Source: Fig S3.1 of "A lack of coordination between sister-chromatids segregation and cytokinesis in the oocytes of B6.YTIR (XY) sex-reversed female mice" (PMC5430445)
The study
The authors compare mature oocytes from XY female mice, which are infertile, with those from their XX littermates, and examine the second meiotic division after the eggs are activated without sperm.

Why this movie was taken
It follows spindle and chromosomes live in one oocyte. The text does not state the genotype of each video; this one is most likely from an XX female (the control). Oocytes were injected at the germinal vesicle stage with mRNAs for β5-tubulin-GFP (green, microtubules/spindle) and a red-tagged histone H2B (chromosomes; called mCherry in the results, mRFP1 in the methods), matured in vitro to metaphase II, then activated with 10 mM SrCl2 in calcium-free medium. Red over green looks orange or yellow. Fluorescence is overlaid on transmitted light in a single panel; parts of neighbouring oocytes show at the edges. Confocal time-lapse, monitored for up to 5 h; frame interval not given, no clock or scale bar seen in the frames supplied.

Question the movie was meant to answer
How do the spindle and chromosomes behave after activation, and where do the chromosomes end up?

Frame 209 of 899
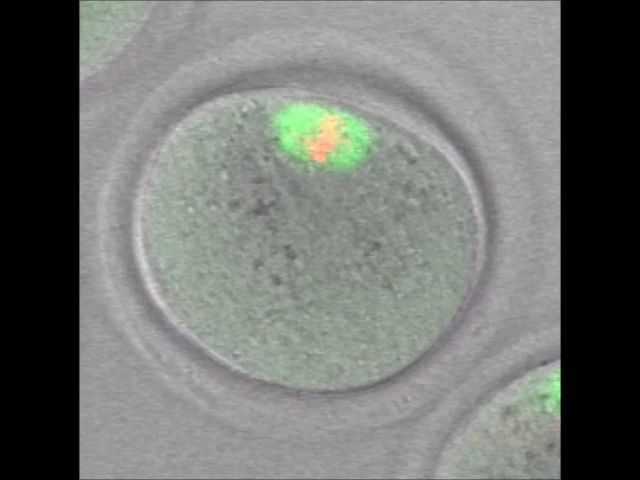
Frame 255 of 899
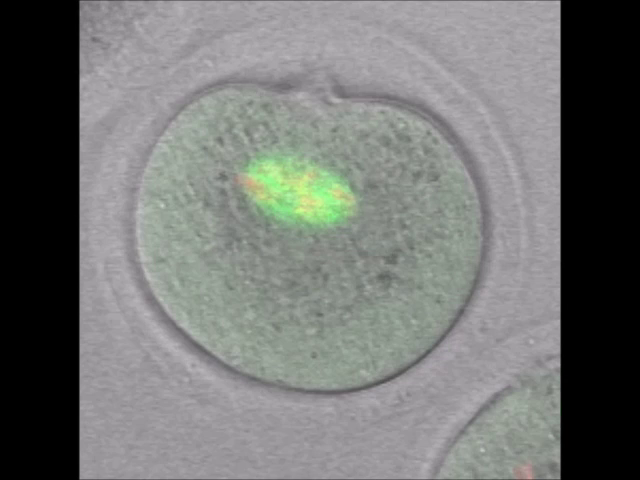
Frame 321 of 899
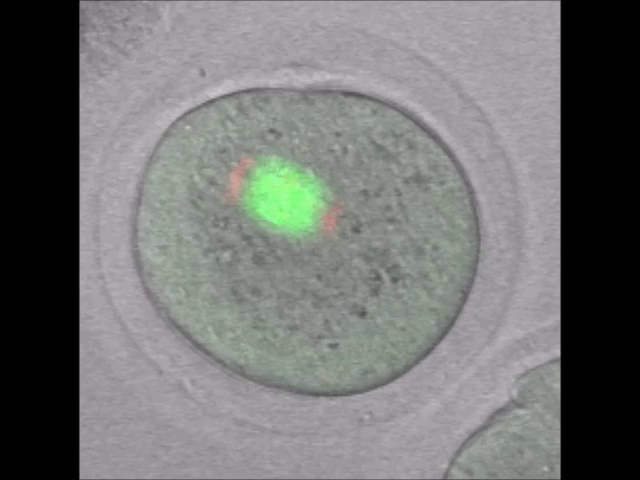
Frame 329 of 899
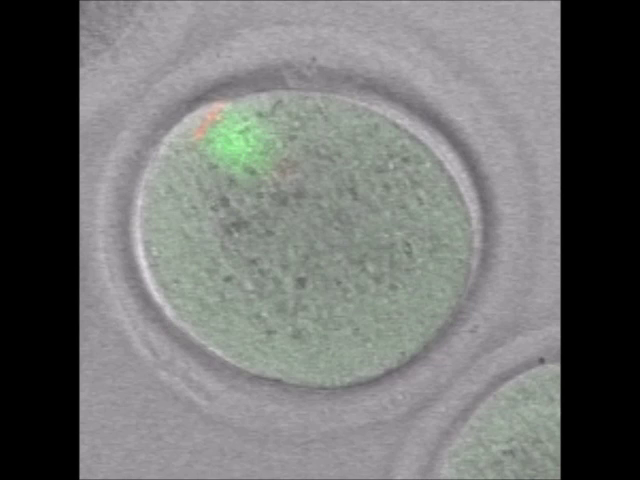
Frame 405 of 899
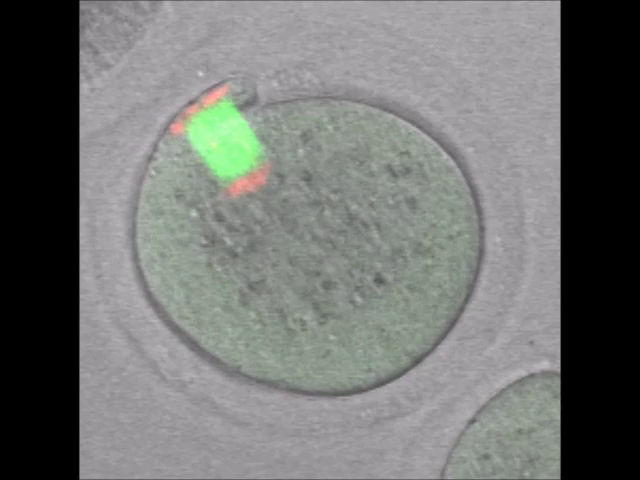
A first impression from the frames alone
The anaphase spindle leaves its metaphase cortical site, sinks inward, and returns to release the polar body at a different site. Seen: at 209-229 the spindle lies just under the membrane. At 255-321 it lies deep in the egg, and the chromatids separate there. By 329-357 it is back at the cortex, but well round the egg's circumference from the notched stretch it left, and the lobe buds at this new place (382-433). Known: MII spindles normally stay tethered by cortical actin, and rotation happens in place. Inference: the cortical site may be chosen anew by the chromatids after anaphase rather than inherited from the metaphase actin cap. This would make a detached anaphase spindle recoverable.

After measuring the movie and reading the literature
Egg spindle sinks inward, then returns and divides
In the one activated XX mouse egg filmed (1 of 1), the chromosome-separating spindle moved about 15 micrometres away from the surface and came back 20-30 minutes later, as the authors already report; it returned to one side of where it left, but the film cannot show whether that spot was newly chosen.

What cannot be tested comes first: there is one XX fluorescent egg, no actin or Cdc42 marker, ten minutes between stacks, and no reliable rolling test during the key steps. Mechanism is therefore inference.

After activation a mouse egg finishes meiosis with its spindle lying under the surface; the spindle then turns and one chromatid set leaves in a polar body. The first reader saw this spindle sink, separate its chromatids deep inside, and return elsewhere.

The excursion is seen in 1 of 1 XX fluorescent eggs. The movie is a string of short z-stacks, 96 distinct pictures in 899 frames; the clock in Fig. 6 implies ten-minute steps. The gap between spindle and surface grows from 5-7 um at 70 minutes to 14-18 um at 100, then falls to 2-6 um at 120. The deep spindle is brightest where the egg outline is sharp and nearly full size, so it was not just out of plane.

The 'different site' depends on the landmark. The spindle centre ends about 40 degrees away. But a parallel spindle normally gives a polar body at one end. The left pole faced 116-117 degrees before departure, the early bud covered 111-142, and the expelled chromatids settled at 122-138. Against this, the final neck lies at 146-154 degrees, 30-37 beyond the old pole, and the left shoulder beside the notch hardly protrudes: mainly the middle sinks. The spindle had also drifted sideways in metaphase without the granules turning. Outline and debris argue against rolling but do not exclude it.

In normal eggs two protrusions flank a midzone furrow and one becomes the polar body; removing cortical attraction sends spindles to the centre; in meiosis I late migration can rescue an off-cortex spindle. I favour, at about 60%, a slow, exaggerated version of ordinary rotation in an injected, in vitro matured egg. A newly chosen site is possible but untested.

The authors report the event: the XX spindle 'once moved away but returned to the oolemma', and Fig. 6 shows this egg. They cite S2.1, which shows no spindle; S3.1 is probably meant. They do not discuss the angle in the passages read. Return occurs in 0 of 2 XY fluorescent movies; in S3.2 the spindle sinks beneath an indented cortex and stays central. What remains beyond the paper is one angular offset in one egg.

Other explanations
(1) Cortical site chosen anew after anaphase (first reader). For: centre lands about 40 deg away; neck settles 30-37 deg past the old pole; notch vanishes before the bud forms. Against: early bud begins at 111 deg, next to the old left pole direction (116-117), and chromatids end at 122-138. Decisive test (live actin/Cdc42) cannot be run. 15%.
(2) Continuing sideways drift of the spindle, independent of detachment. For: centre moved 58 to 83 deg in metaphase without the granules turning; same sense of motion later. Against: does not explain the inward excursion; after frame 447 the neck no longer drifts that way. 13%.
(3) Egg rolled, or spindle cortical out of plane. For: granule matching fails after 231; z-step unknown; the neighbour also changes around 231-259. Against: lower outline 0-4 deg, debris at the top, deep spindle brightest in planes with a sharp, nearly full-size outline. 8%.
(4) Montage artefact of mixed z-planes. Against: planes of one time point agree, and Fig. 6 shows the same order with a clock. 4%.

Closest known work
NEAREST: PMC5430445 (source, opened), same egg, leave-and-return stated; only the angular measurement is added here.
PMC8448345 (passages opened): MII; furrow plus two protrusions, one becomes the polar body; inward furrow force against Cdc42-dependent attraction; a detached inner cluster moves back to the protrusion; Cdc42 block gives central spindles; PLK1 inhibition made 10 of 35 spindles spin round the periphery. Differs: return of a wholly detached, unperturbed spindle not seen in the passages read.
PMC3179692 (passages opened): SrCl2-activated MII eggs, cap protrusion plus unilateral midzone furrow, then rotation. No deep excursion in the passages read.
PMC6168559 (passages opened): meiosis I; migration after anaphase onset can fully compensate for failed earlier migration. Differs: meiosis I.
PMC7341875, PMC2746308: abstracts only, not opened.
LEFT AS NEW: at most, in 1 egg, an offset of 30-37 deg between the old pole direction and the final neck.

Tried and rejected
My first claim that the bud simply matches the old left shoulder: narrowed, because the final neck lies at 146-154 deg and the shoulder barely protrudes. Granule correlation for rolling: works within stacks and from 119 to 231, fails across the 80-120 min steps, so its silence there is not evidence. Granule-density dipole: scattered even between planes of one time point (78 vs 45 deg), discarded. Treating every picture as a time point: rejected, focus cycles. Frame 241 position in a check (107 deg, length 61) came from a split mask; a check gives 87. A check's frame 249 position has the same split-mask fault (108 vs 87). Searches for MII detachment and return found nothing closer.

